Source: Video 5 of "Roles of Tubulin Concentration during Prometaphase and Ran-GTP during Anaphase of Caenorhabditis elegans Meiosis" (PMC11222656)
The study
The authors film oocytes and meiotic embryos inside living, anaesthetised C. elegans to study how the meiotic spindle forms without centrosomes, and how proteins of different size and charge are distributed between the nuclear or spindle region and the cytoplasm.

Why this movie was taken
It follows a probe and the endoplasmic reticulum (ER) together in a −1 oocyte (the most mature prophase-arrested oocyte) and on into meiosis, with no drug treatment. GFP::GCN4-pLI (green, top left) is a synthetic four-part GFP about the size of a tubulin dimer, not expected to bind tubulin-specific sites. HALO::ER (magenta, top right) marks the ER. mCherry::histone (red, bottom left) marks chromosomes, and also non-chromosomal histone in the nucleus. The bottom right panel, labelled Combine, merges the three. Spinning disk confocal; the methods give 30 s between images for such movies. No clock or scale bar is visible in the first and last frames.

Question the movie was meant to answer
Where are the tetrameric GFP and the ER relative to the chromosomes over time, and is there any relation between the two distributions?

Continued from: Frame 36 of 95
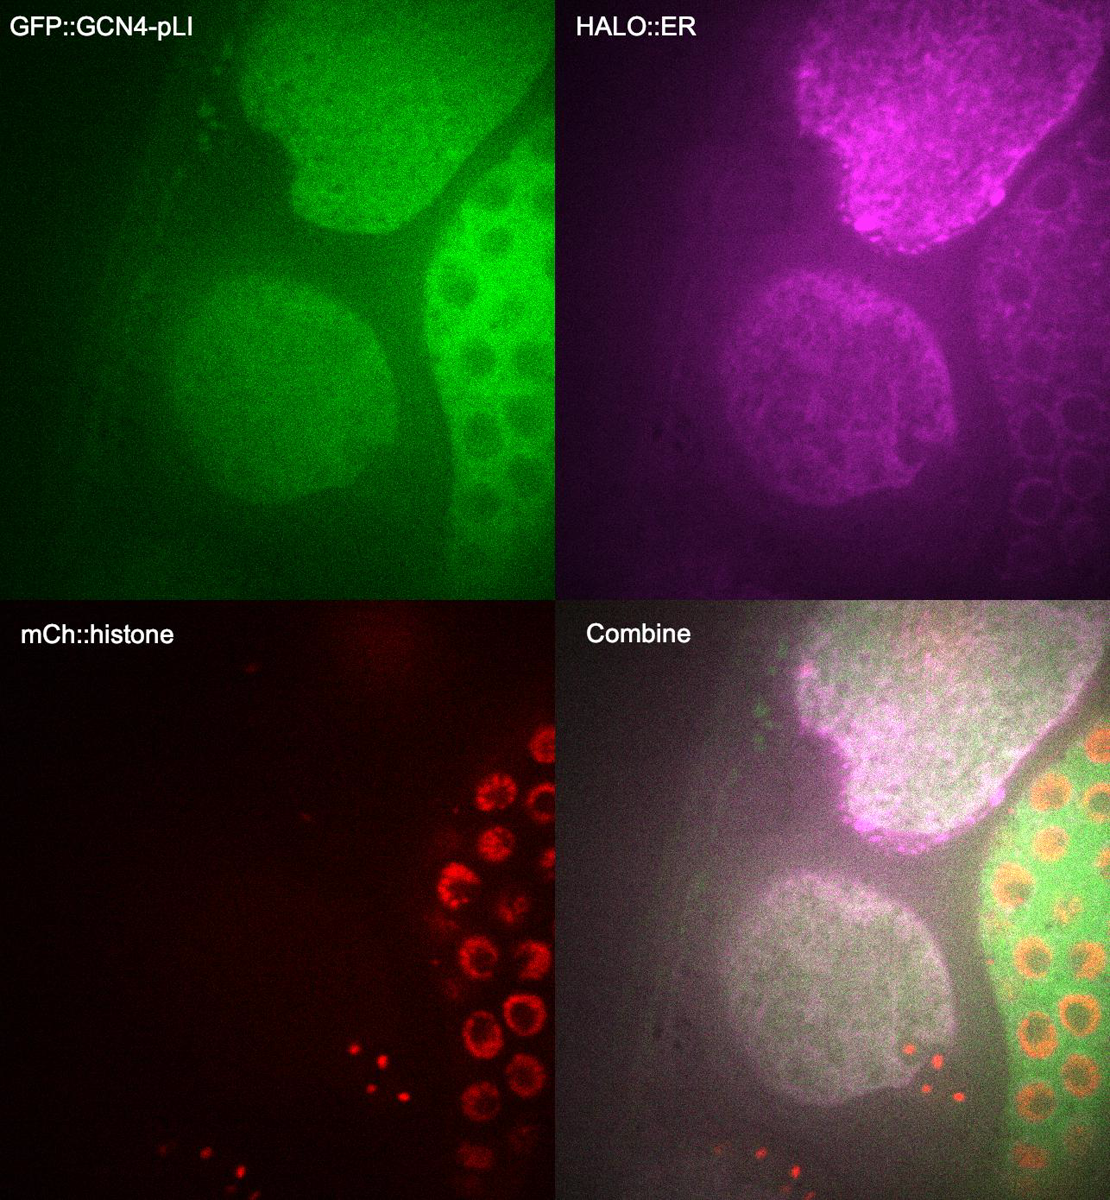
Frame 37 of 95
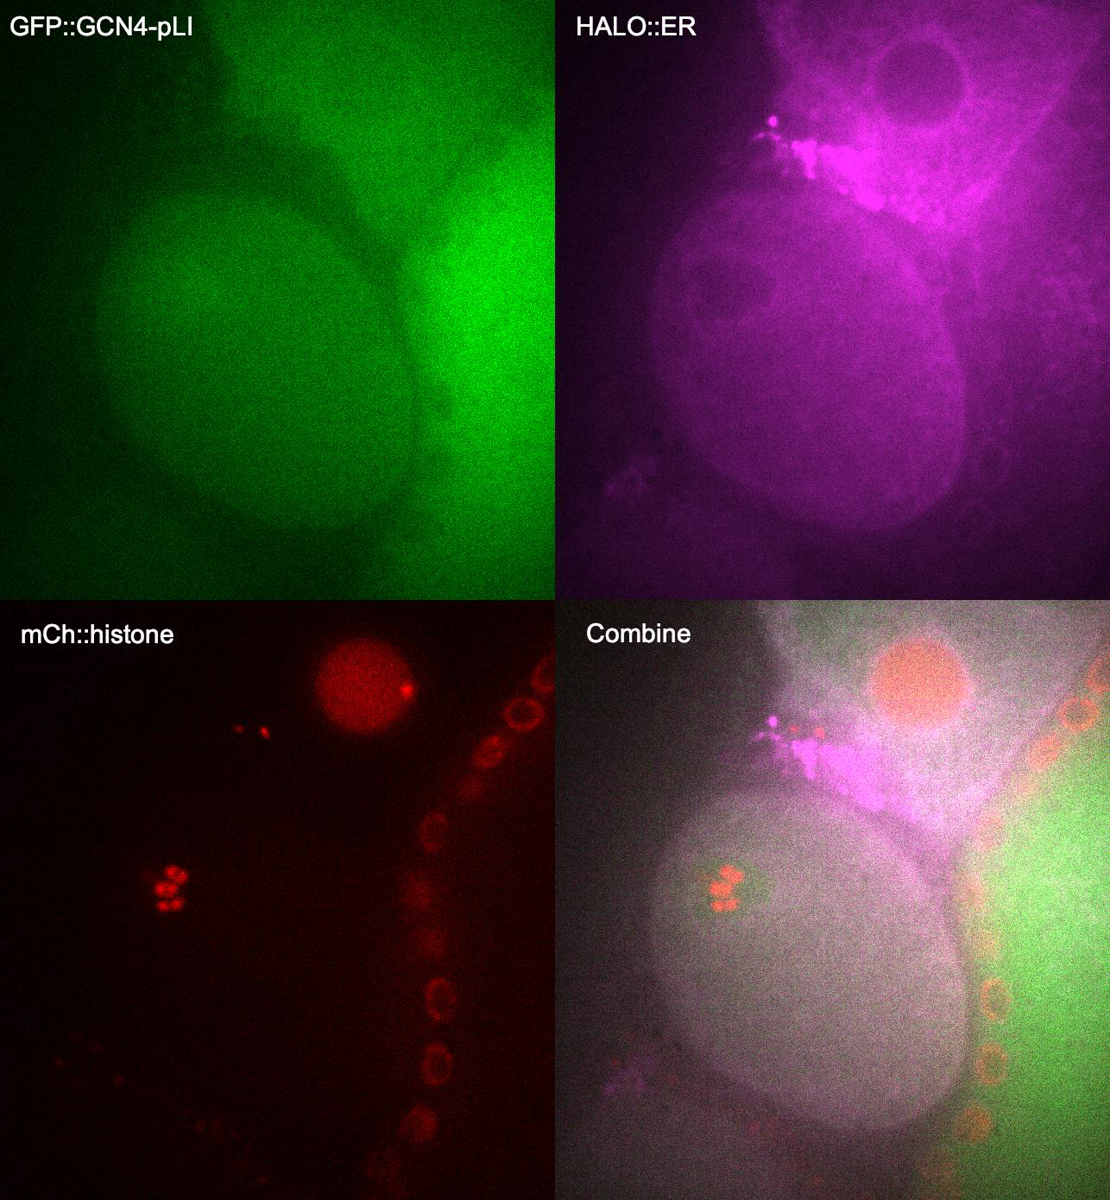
The ovulated oocyte has kept an organelle-poor space around its chromosomes, with GFP::GCN4-pLI still in it. Focus has returned to the depth of the chromosomes, where the bivalents form one tight cluster of about six lobes in three pairs. This supports continued gathering for spindle assembly, although microtubules are unlabelled and metaphase alignment cannot be judged.

ER marker still partly rims a small oval clear zone, and a modest tetramer excess overlaps that zone and extends beyond the chromatin. The enrichment therefore outlasts free-histone loss and ovulation, and still follows ER exclusion better than chromosome binding, though out-of-focus light blurs its edge.

The oocyte now has a smooth egg-shaped outline, probably moulded by the spermatheca, but the change of plane exaggerates its apparent growth. The −2 oocyte remains arrested, its nucleus full of free histone behind an intact ER rim. Intensely ER-marked material lies between the two cells, with two compact histone spots beside it that could be sperm; its identity remains open.

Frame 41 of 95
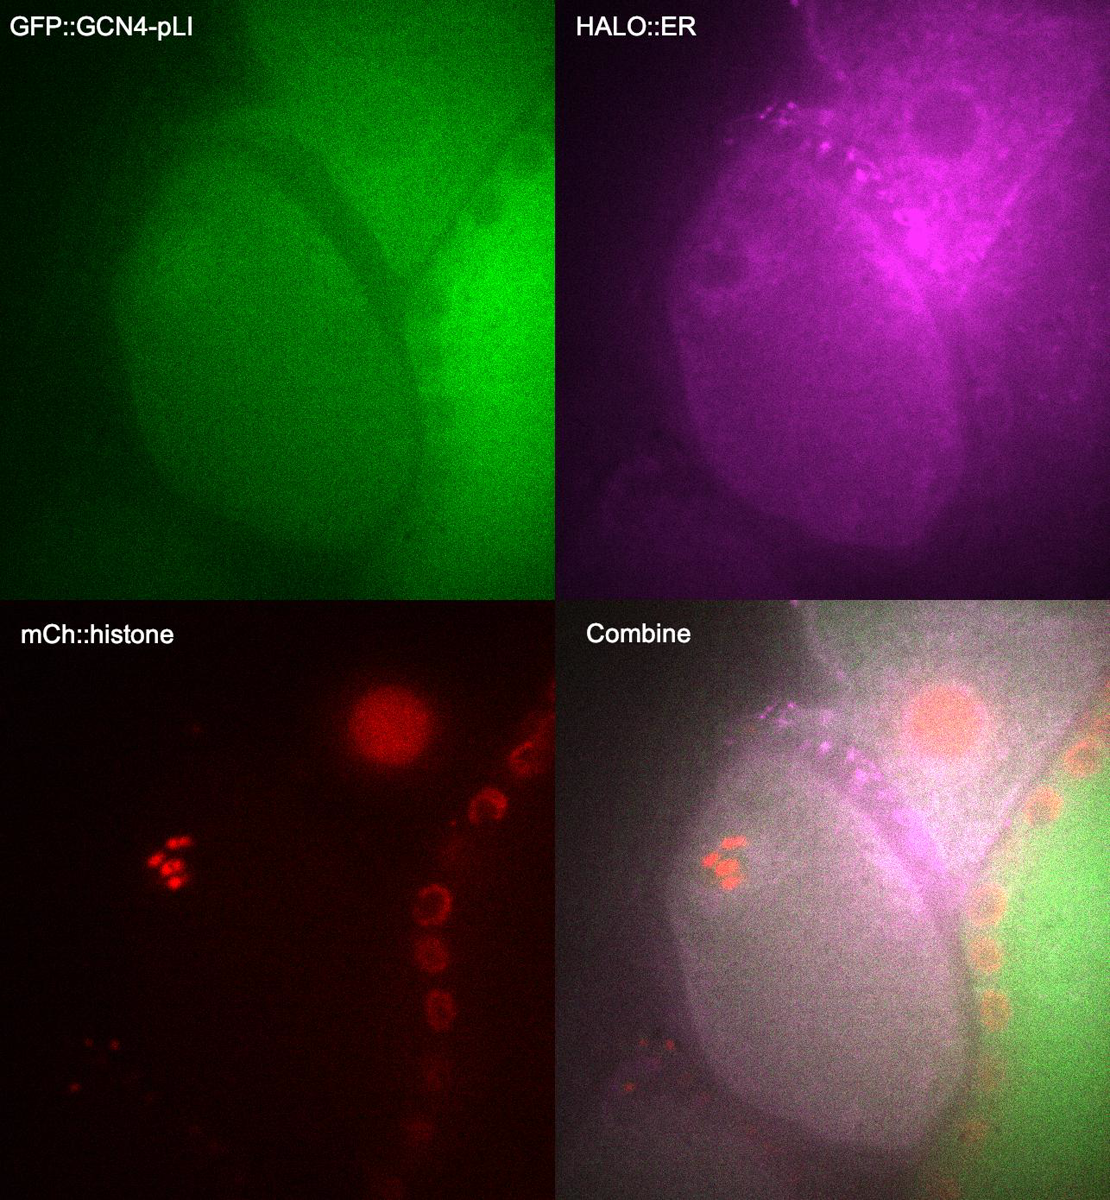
The ovulated oocyte is still gathering its bivalents into a spindle region, with an organelle-poor space kept around them. Over these roughly two minutes, four or more bivalents rearrange within one cluster. Several appear as two-lobed rods, probably paired homologs seen side-on, but their mixed orientations show no clear metaphase alignment. The brief loss of most of them around frame 39 reflects a passing focus change.

ER marker borders a clear zone that fits the chromosomes more closely at frames 40–41 than at 37. That could be further collapse of the envelope remnant or a different slice through it. The excess of GFP::GCN4-pLI holds steady there, about a tenth above the cytoplasm just beyond the zone, so the tetramer has not left the space even where its outline is narrow.

The oocyte's outline changes from smooth to faceted, probably as surrounding somatic tissue squeezes it. The ER-marked clump spreads into a beaded line along the tetramer-free gap facing the −2 oocyte, supporting a somatic origin, perhaps sheath or the spermathecal neck.

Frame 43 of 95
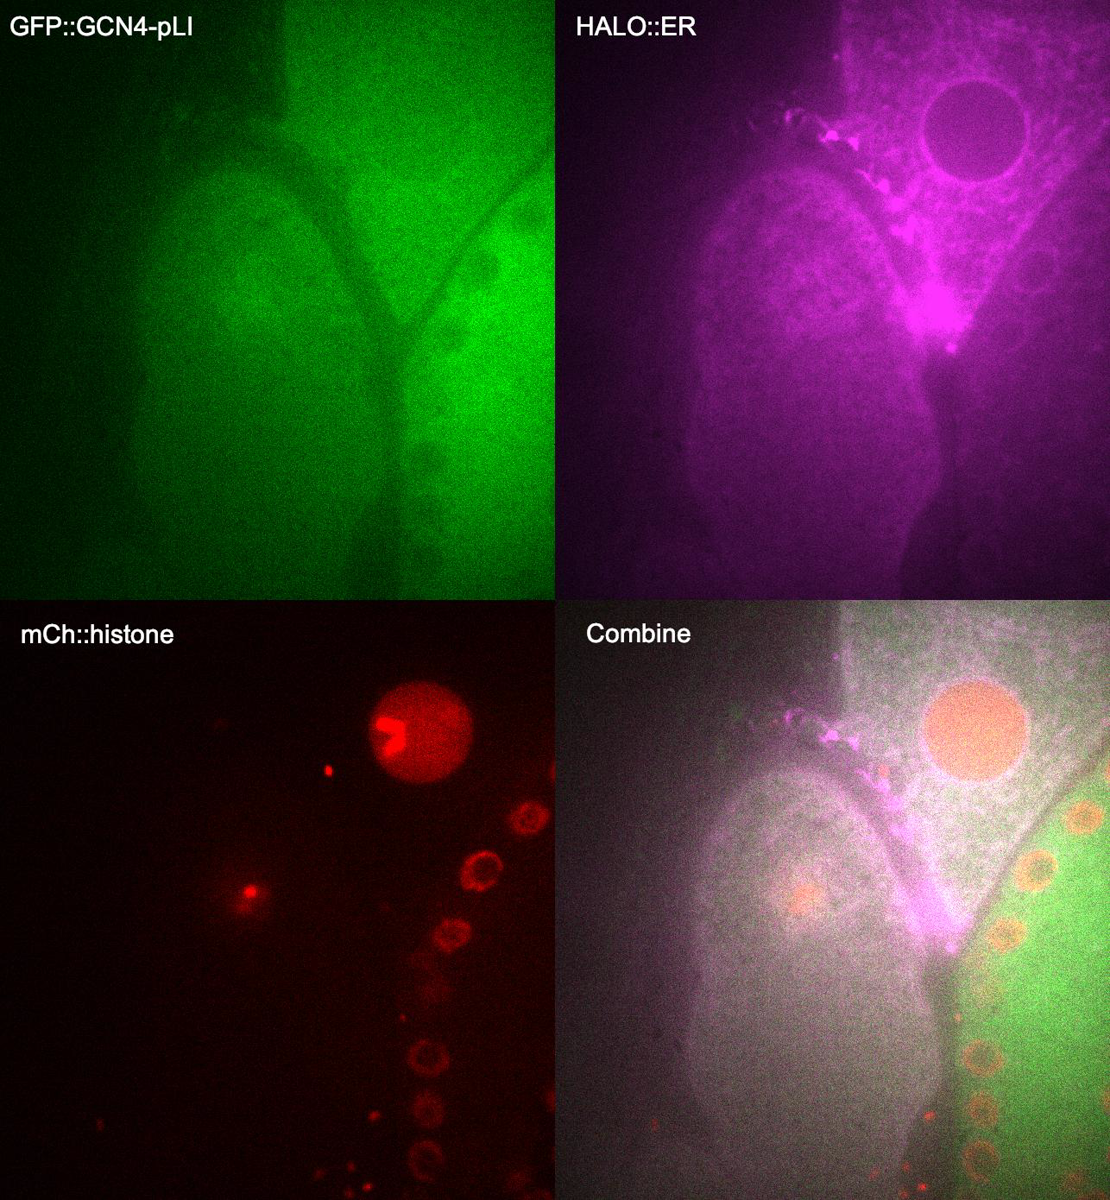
The ovulated oocyte is still being reshaped: over about a minute its outline gains a shallow waist on both sides. Squeezing by the spermatheca or its neck is probable, although the optical plane also changed, since the −2 nucleus now shows a sharp ER rim and condensed bivalents.

The spindle region has shifted inward from the nearby cortex, farther than the −2 nucleus moved, suggesting that it was carried by deforming cytoplasm or a rolling oocyte. Its chromosomes are mostly out of focus, leaving one sharp spot in a haze, so this is not evidence of chromosome compaction or metaphase alignment.

Coarse ER patches now fill the surrounding cytoplasm without a resolvable clear zone. GFP::GCN4-pLI is faintly and broadly brighter there, overlapping the chromosome haze. It could be out-of-focus enrichment, but ER marker is brighter in the same area, so this plane cannot test exclusion. The −2 oocyte remains arrested, with free histone retained and ER excluded, yet no clear tetramer excess marks its nucleus.

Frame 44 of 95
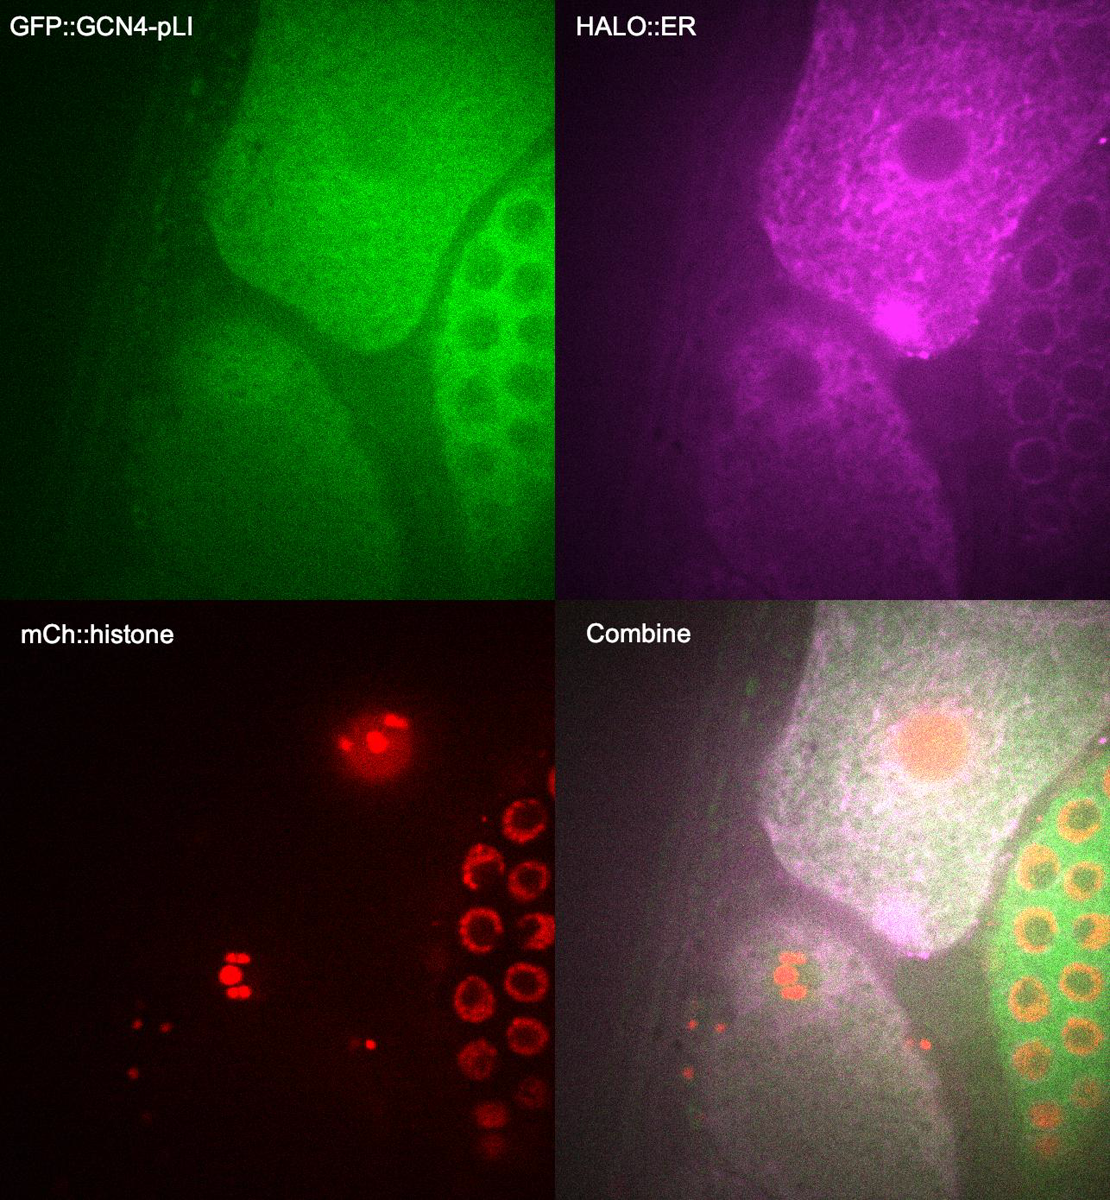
The ovulated oocyte has been pushed bodily away from the −2 oocyte. Within one frame its trailing tip retreats by more than the diameter of the −2 nucleus, while that nucleus shifts only slightly. Sperm nuclei, which lay along its leading end at frames 41–42, now lie beside its trailing half. It is therefore probably being squeezed through the spermatheca toward the uterus, with the waist at frame 43 marking a constriction. The wall and valve are unlabelled, and the optical plane also changed, so exit itself is not shown.

The oocyte still maintains an ER-poor space around its chromosomes, so the blurred spindle region of frame 43 was a focus effect. ER marker clusters around a distinct clear pocket that extends beyond the chromatin on one side. Two bivalents appear as parallel two-lobed rods flanking a rounder one, perhaps seen end-on. This could be early alignment on a shared spindle axis, but one view without microtubules cannot establish that.

GFP::GCN4-pLI is modestly brighter across the pocket, without outlining the bivalents, again favouring ER exclusion over chromosome binding. Fertilisation remains unproven. The ER-bright clump now overlaps the tetramer-filled tip of the still-arrested −2 oocyte, making its somatic origin less certain.

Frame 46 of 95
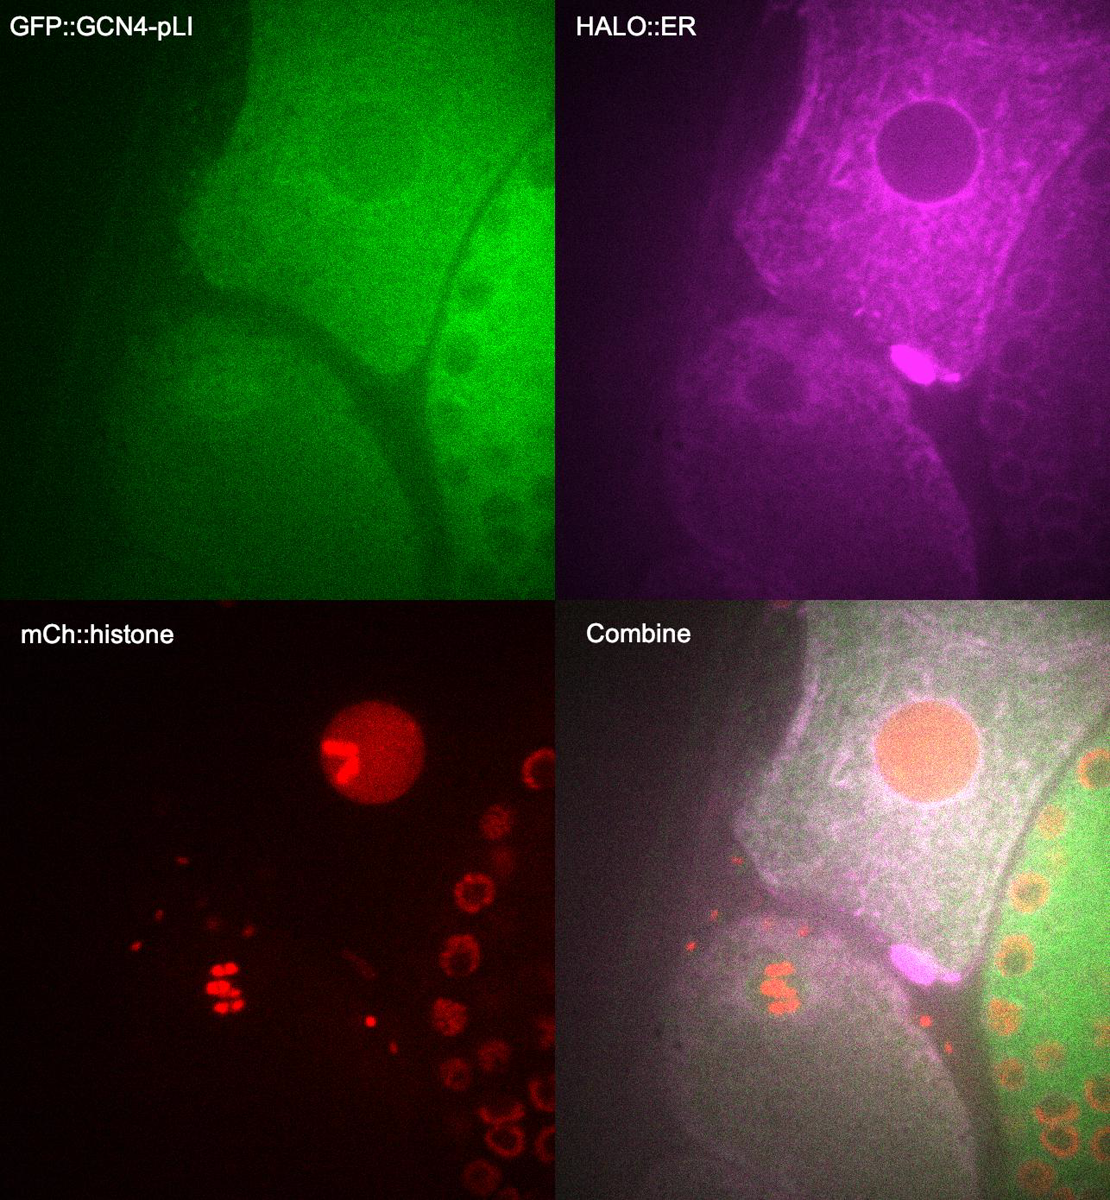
The ovulated oocyte's bivalents now look ordered on a common axis, as expected of an assembling meiosis I spindle. At frame 44 two parallel rods flanked a rounder body; by frame 46 three two-lobed rows lie side by side, with extra lobes suggesting overlapping bivalents. This strengthens the case for alignment toward metaphase, though part of the change over about a minute is a new focal plane, and microtubules are unlabelled. No homolog separation is evident.

ER marker still surrounds a clear pocket around the chromosomes, and GFP::GCN4-pLI remains faintly and diffusely brighter there without outlining them. In contrast, the arrested −2 nucleus excludes ER and keeps free histone, yet shows no tetramer excess, so ER exclusion alone again seems insufficient.

The ER-bright clump now sits as a compact body at the tetramer-free gap, coinciding with a faint, elongated histone signal. This resembles a flattened somatic nucleus, so frame 44's doubt about somatic origin probably reflected optical overlap. Sperm flank the oocyte, but fertilisation remains unshown.

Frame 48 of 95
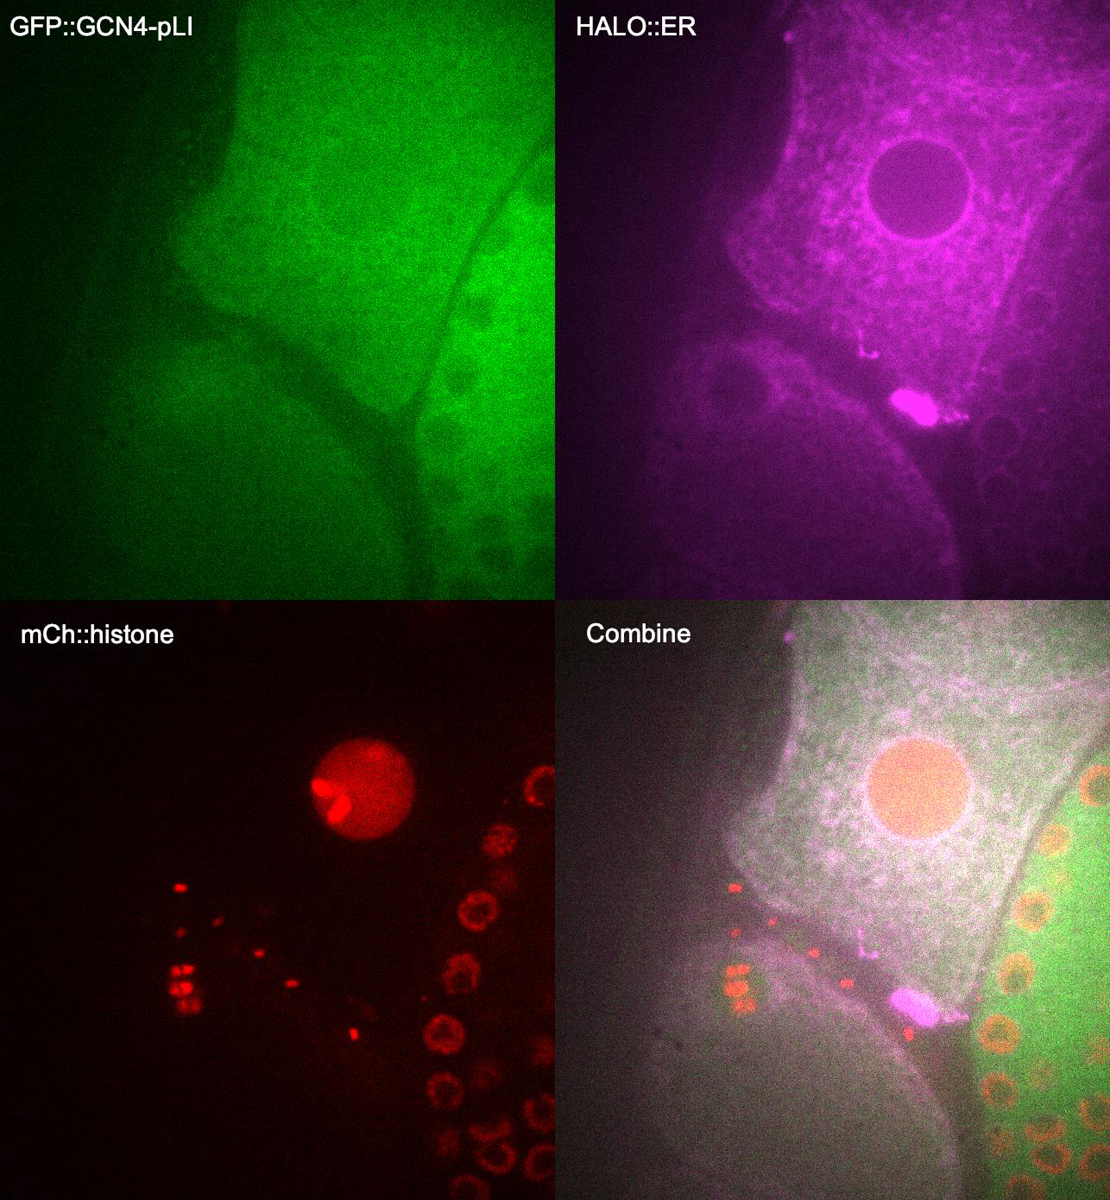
The ovulated oocyte holds its bivalents in an ordered array, consistent with a meiosis I spindle nearing or at metaphase. Over about a minute three two-lobed rows persist, their lobes falling more nearly into two columns. This looks like a side view of bivalents with homologs facing opposite poles. The lobes stay close together, so there is no sign of anaphase; the lowest row has mainly blurred.

The array and its clear pocket shift together away from the ER-bright clump, farther sideways than the −2 nucleus. The oocyte is probably rolling or deforming, carrying the spindle region with it.

ER marker still rims the pocket, and faint, diffuse GFP::GCN4-pLI excess still overlaps it, so the ER-poor space moves with the spindle region. The arrested −2 nucleus again shows ER exclusion without tetramer excess.

More sperm nuclei now line the tetramer-free gap between the oocytes, suggesting spermathecal sperm outside the ovulated cell; none is seen entering.

